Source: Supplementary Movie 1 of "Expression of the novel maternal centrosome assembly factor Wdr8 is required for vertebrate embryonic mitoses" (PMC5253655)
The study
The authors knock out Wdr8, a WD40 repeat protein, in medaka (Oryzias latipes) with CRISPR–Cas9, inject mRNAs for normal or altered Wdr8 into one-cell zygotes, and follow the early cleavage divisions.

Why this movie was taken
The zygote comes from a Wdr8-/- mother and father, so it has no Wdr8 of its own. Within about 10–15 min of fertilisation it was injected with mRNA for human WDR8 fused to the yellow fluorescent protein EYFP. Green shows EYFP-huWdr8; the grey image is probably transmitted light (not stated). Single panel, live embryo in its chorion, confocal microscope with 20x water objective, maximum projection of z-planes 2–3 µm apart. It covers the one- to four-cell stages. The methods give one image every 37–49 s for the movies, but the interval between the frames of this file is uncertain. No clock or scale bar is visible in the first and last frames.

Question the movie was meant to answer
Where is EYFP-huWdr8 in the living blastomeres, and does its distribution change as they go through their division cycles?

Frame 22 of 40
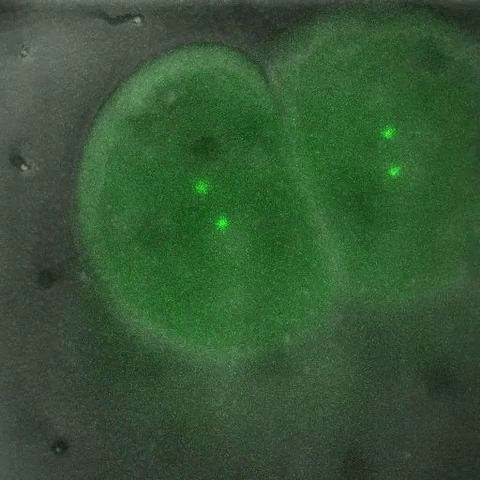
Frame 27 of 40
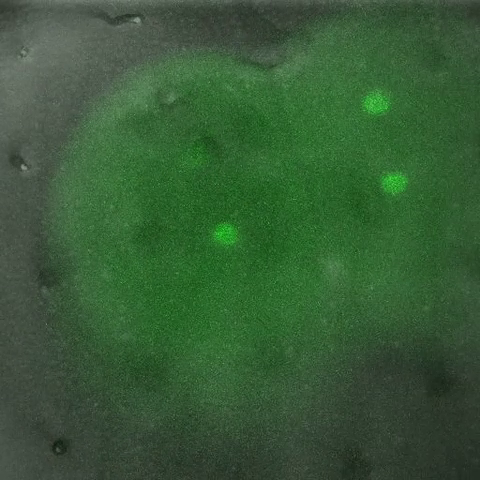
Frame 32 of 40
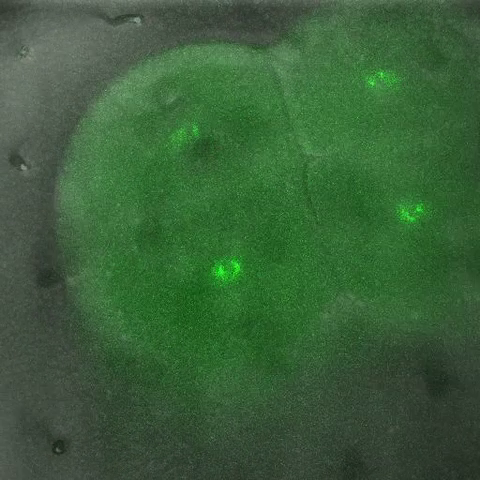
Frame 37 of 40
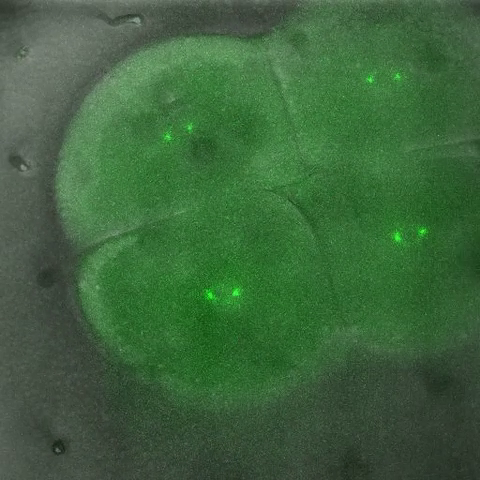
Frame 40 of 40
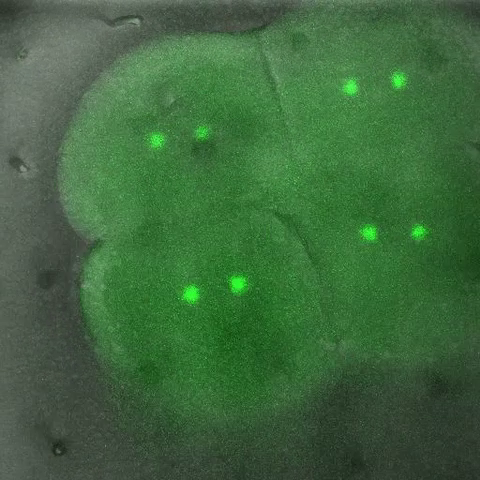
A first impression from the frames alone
Centrosome pairs step inward toward the embryo centre at mitotic entry, while the outer margin does not. Seen, by rough reading of the contact sheets: the two pairs approach by about 6-7% between frames 22 and 24 as the blastodisc margin starts to spread outward. Between 38 and 40 the four pairs approach by about 8% across the second furrow and about 5% across the first, so they converge on the centre along both axes. The nearby fixed shadow and the outer margin hardly move. The notes reported the steps across the furrows but not the two-axis convergence or the opposite motion of the margin. Known: large interphase asters hold and move centrosomes through pulling on microtubules. Inference: the steps may be elastic or flow recoil when those asters disassemble, or a deep cytoplasmic flow toward the centre. Movement along a sloping path in depth could also project as convergence.

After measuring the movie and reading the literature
Centrosomes slip back inward as division begins
In one medaka embryo, in both of the two divisions that could be followed, the paired centrosomes of neighbouring cells moved about 5–10 micrometres back toward each other as the centrosomes swelled for the next division.

Three tests that the proposed cause needs could not be run: no other movie has trackable centrosome pairs, microtubules and DNA are unlabelled, and depth is lost in projection. What follows is therefore a movement seen in one embryo, 2 of 2 times, with an untested cause.

Between divisions, each daughter cell carries a pair of centrosomes that drifts away from its neighbour's pair. At the two-cell stage the separation rises in every frame from 11 to 22, reaching 187 px, then drops to 176 and 172 px before rising again. All four poles move inward, and these are the only closing steps in frames 12-29. At the four-cell stage all four neighbour distances fall at frames 38-39, by 3-7%, and by 5-8% by frame 40; all eight poles move inward and the pattern contracts on both axes. From the scale bar in Fig. 2a, each pair moves roughly 5-9 um. Fixed marks move less than 1 px, so drift is excluded.

Both steps follow, by one frame, the first brightening of the foci, and accompany their swelling. I read this as mitotic entry, although the authors call the last time point 'end of mitosis'.

Several measurements complicate the picture. The lower two pairs were already closing slightly across the first furrow before the step, so it is not simply the reversal of a drift. Less than half of the two-cell drift is undone. The margin is not still: at frames 22-24 it spreads outward on the left, and on the lower side by one of two measures; at 38-40 it is mixed. The nearby shadow is a static mark, and cytoplasmic flow could not be measured.

The leading explanation, at about 0.5, is that cytoplasm held apart by interphase asters is released and flows partly back while the cells flatten. Nearest is the zebrafish ratchet study, where cytoplasm softens in M-phase and flows back when microtubules are removed; a preprint adds outward flow in medaka and recoil in frog extract. Shape change alone, or oblique motion in depth, remain open.

Fig. 2a of the source paper contains the second step in two panels, but no passage I read mentions it. What would be new is the inward centrosome step at an unperturbed division. I did not find it in the passages read of five papers, but the 2010 aster study could not be opened. It is best scored as a new case of a known mechanical cycle.

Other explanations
1. Passive result of cell-shape or cortical relaxation, without aster recoil: about 0.25. For: flattening at 22-25, and it would also explain closure without prior drift. Against: outline changes at 38-40 are mixed, yet the step is as sharp.
2. Motion along a sloping path in depth, seen in projection: about 0.15. For: maximum projection; the upper-left focus fades at 24-27 while the others stay bright; focus of the margin changes. Against: six of six pairs converge, including ones that brighten; a real lateral component is needed. Not testable here.
3. Active pull by new mitotic asters or repositioning by the nucleus: about 0.06. For: centrosome maturation begins one frame earlier. Against: whole pairs translate together; no marker to test it.
4. Stage drift, rotation, magnification or refraction: about 0.02. Opposed motion across furrows with fixed marks. Refraction through a flattening dome was only estimated by reasoning (about 2 um or less).
5. Focus swelling biasing centroids: about 0.02. Against: partners in a pair shift the same way toward the centre at 22-23 and 38-39, though by unequal amounts (1.9-12.5 px at 38-39).

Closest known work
Nearest: PMC12916326 (opened by passages), zebrafish mechanical ratchet. Same: interphase asters hold the cytoplasm stiff; when they are removed the cytoplasm flows back and bands collapse. Differs: that flow-back was induced and scored on band and cytoplasm outline. Left as new: an inward centrosome step of neighbouring pairs at an unperturbed division, in medaka, 2 of 2 events in one embryo.
PMC13640693 (preprint, opened by passages): outward flow of centrosomes and cytoplasm after mitosis in frog extract, flow in medaka embryos, partial recoil of extract. Reversal at next mitosis not found in passages read.
PMC7759381 (opened by passages): outward co-movement of asters and organelles; no reversal in passages read.
PMC10834446 (opened at the centrosome section): medaka centrosome orientation and spindle length; no between-cell convergence in what was read.
PMC12979205 (opened by passages): aster partitioning in zebrafish; not this step.
Wuehr 2010, the key aster study, was not opened (a check tried a guessed id and failed), so it could already show the reversal.

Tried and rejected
Block matching for cytoplasmic flow: locked on to static marks, so its near-zero vectors say nothing about cytoplasm. Tracers in the three other movies: only static shadows, margins and compression blocks. First mitosis as a third event: foci too faint before frame 9; at frame 10 one pair was not resolved, so that frame is not used. Drift, tested with five fixed marks, rejected. Exact clock not recoverable.

